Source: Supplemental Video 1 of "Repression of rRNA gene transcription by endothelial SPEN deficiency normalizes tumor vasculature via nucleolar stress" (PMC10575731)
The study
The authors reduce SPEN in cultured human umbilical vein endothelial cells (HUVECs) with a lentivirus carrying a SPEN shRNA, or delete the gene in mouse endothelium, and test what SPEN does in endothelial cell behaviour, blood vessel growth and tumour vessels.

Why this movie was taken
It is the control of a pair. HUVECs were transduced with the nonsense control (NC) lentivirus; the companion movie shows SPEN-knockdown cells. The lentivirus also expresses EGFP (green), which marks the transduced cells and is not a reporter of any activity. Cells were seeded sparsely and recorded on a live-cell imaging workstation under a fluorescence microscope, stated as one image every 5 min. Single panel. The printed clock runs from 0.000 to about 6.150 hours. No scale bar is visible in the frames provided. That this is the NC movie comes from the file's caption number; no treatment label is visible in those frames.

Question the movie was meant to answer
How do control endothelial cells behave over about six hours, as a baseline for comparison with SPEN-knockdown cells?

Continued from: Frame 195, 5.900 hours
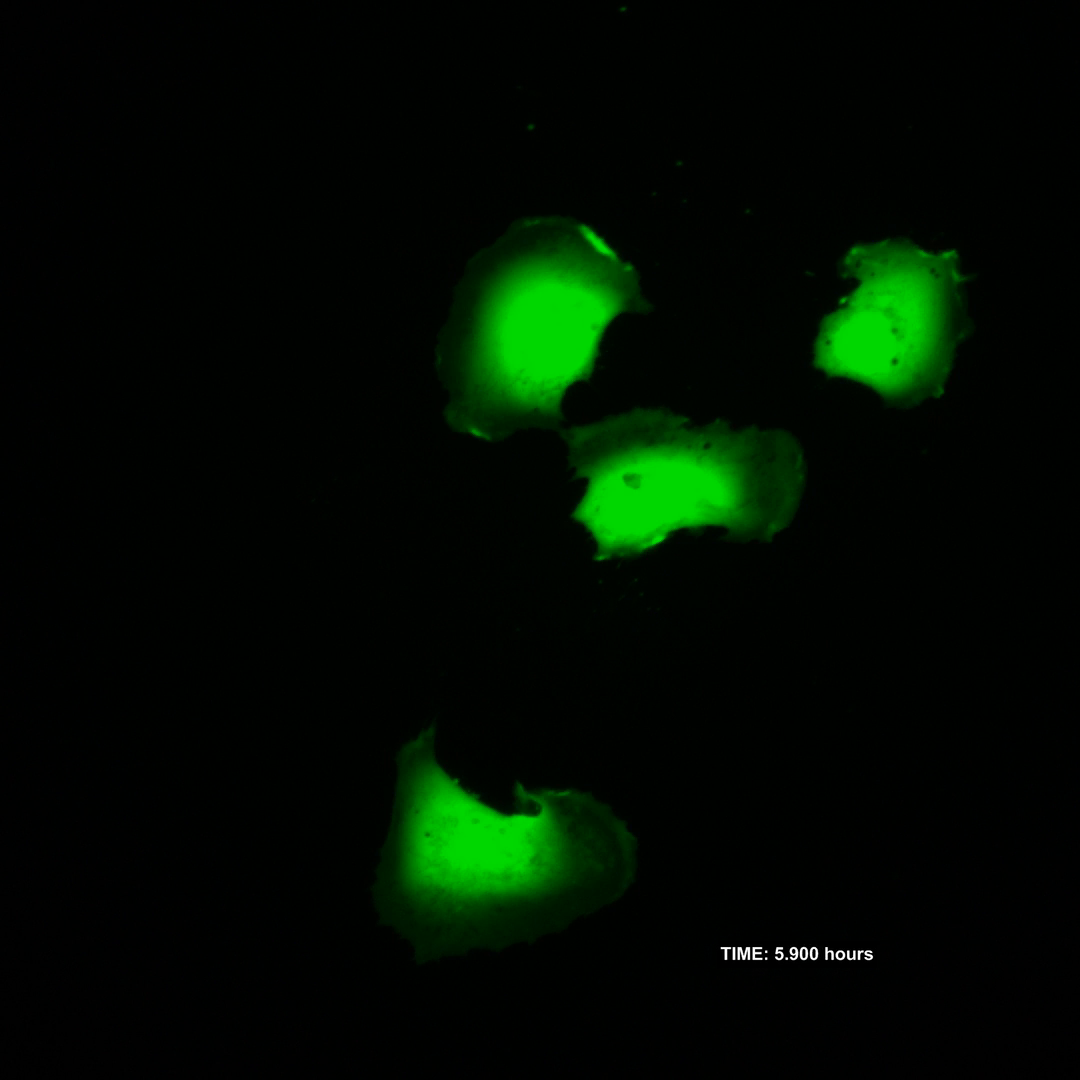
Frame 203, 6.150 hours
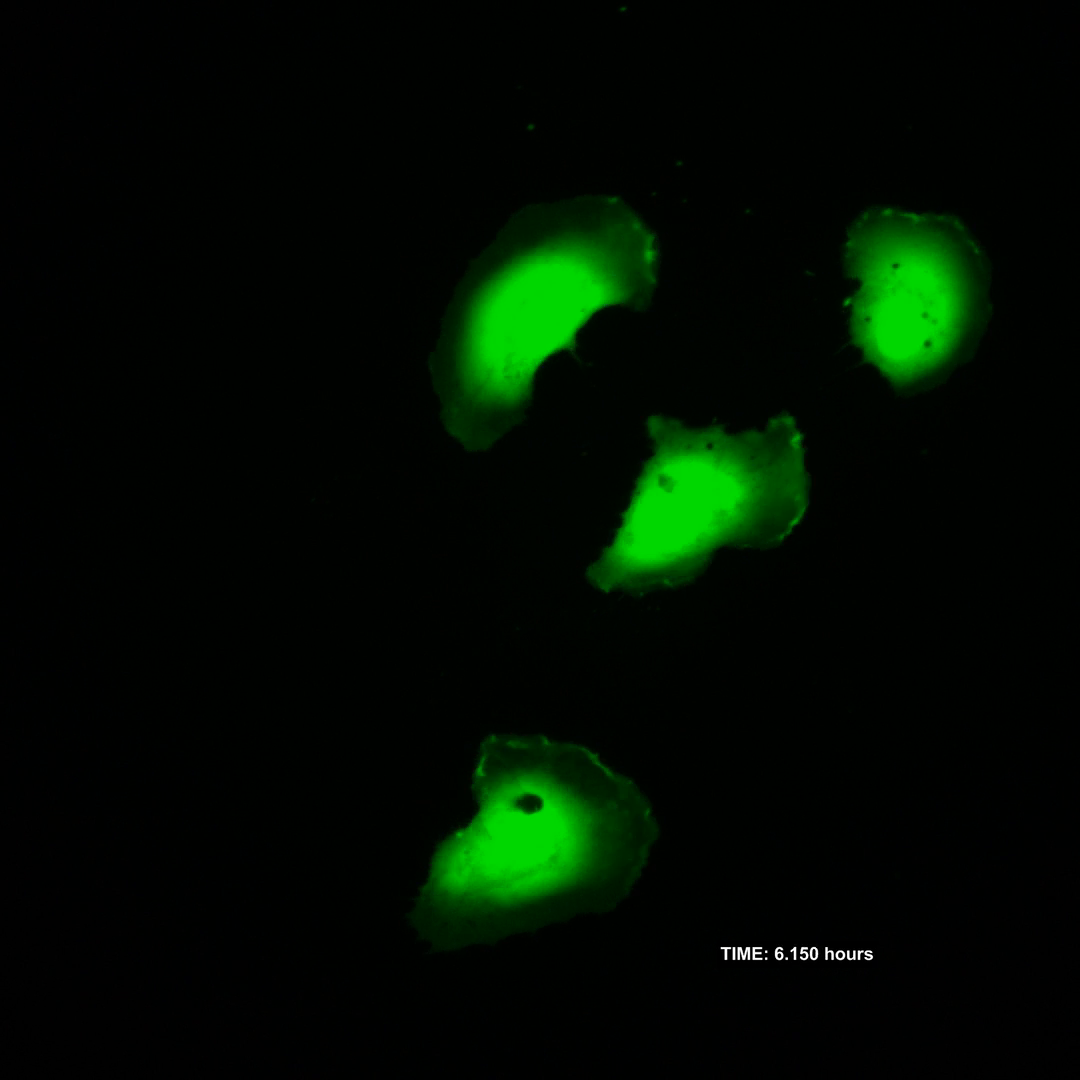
All four daughters end as separate crawling cells; the larger sibling's last link to the former leader thins out by 5.983 hours and is gone by 6.066, about an hour and a half after they first touched. The larger sibling stretches into a crescent, its broad lamella leading outward and its rear hollowed into two arcs around a spike with fine retraction fibres, as expected for myosin tension between remaining anchors. The smaller sibling advances outward too, leaving fibres behind. The former leader spreads lamella from its old arched rear, then loses its upper corner between 6.066 and 6.150, probably by adhesion failure; its concave flank straightens as its axis turns again.

The isolated sister drops its upper spike by 5.983 while lamella closes over the marginal notch, trapping a dark hole that new Rac-driven protrusion then leaves further inside. The hole lies at almost exactly the spot its earlier pocket had occupied, so both were probably gaps around the same adherent particle; the leader's body-borne pocket still fits a vacuole.

The control baseline is thus continual repolarisation, two completed cleavages and only transient contacts.

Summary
Isolated endothelial cells crawl by pushing out lamellipodia, probably through Rac-driven actin assembly, and pulling in their rears, probably through myosin tension. From 0 to 1.8 hours the two cells mainly reshape. Their rear tails and flanks release abruptly while rival lamellae compete, so their bodies shift little. The lower cell is spherical by 2.483 hours and furrows at 2.983. The upper cell withdraws after 2.983, is spherical by 3.400 and furrows by 3.816, showing that both roundings were mitotic. In each pair a fine strand, probably the midbody bridge, still joins the daughters as they spread; it breaks by 4.483 in the first pair and by about 5.57 in the second. Daughters re-adhere and show lamellae within about half an hour, and one migrates persistently toward the second pair. It touches one of that pair by 4.483 and the other by 4.816. Ruffles fade at the contacts and persist on free edges, as in contact inhibition. The smaller sibling detaches by 5.400; the larger stays linked by strands and a narrow corner until about 5.98. By 6.150 hours four separate cells are crawling. Abscission is probable but unproven.

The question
In this field, control HUVECs spread, repolarise repeatedly, divide, re-spread within about an hour and make only transient contacts. The frames at 0.000 and 1.566 hours show the changing polarity; 3.983 shows the second cleavage with the first daughters already spread; 5.233 and 6.150 show contact and then separation. All cells stay intact, with no sustained blebbing or lysis. The movie answers the question partly. It describes the behaviour clearly, but two cells and their four daughters in one field cannot give reliable migration or division rates, and mitosis interrupts crawling. Without a scale bar, speed is uncalibrated. The companion knockdown movie follows a single broadly spread cell that does not divide, so the pair suggests a contrast but is too small to establish the effect of SPEN.

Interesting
1. The two mothers cleave within about 50 minutes of each other, each roughly half an hour after becoming spherical, and their daughters' strands last about 90 and 100 minutes. The mothers could be sisters or share cell-cycle timing after seeding. Chance is equally plausible with two cells, so confidence is low. Lineage tracking with a FUCCI reporter in many fields would test synchrony, and a midbody marker would show whether the strands are bridges; in HeLa cells, sparse culture and tension delay the final cut (PMC9730121).

2. Dark pockets exclude EGFP for two different reasons. One travels with the former leader's body, suggesting a vacuole. In its isolated sister the pocket stays over one spot on the substrate, opens when the edge retracts past it, leaves specks there, and re-forms as a hole in nearly the same place when the cell returns. The cell probably flows around an adherent particle. I am fairly confident about this, less so about the vacuole. Phase contrast, membrane dye, fluid-phase dextran and confocal sections would separate the two.

3. The two contacts last about 35 and 85–90 minutes, the longer one ending as strands and a narrow corner, and both end mainly because the second pair's daughters withdraw. Recently divided cells may be slow to build junctions, or sparse cells may favour contact inhibition of locomotion. Confidence is moderate for the behaviour, low for the cause. VE-cadherin and Rac imaging, comparing post-mitotic with interphase contacts, would test this.

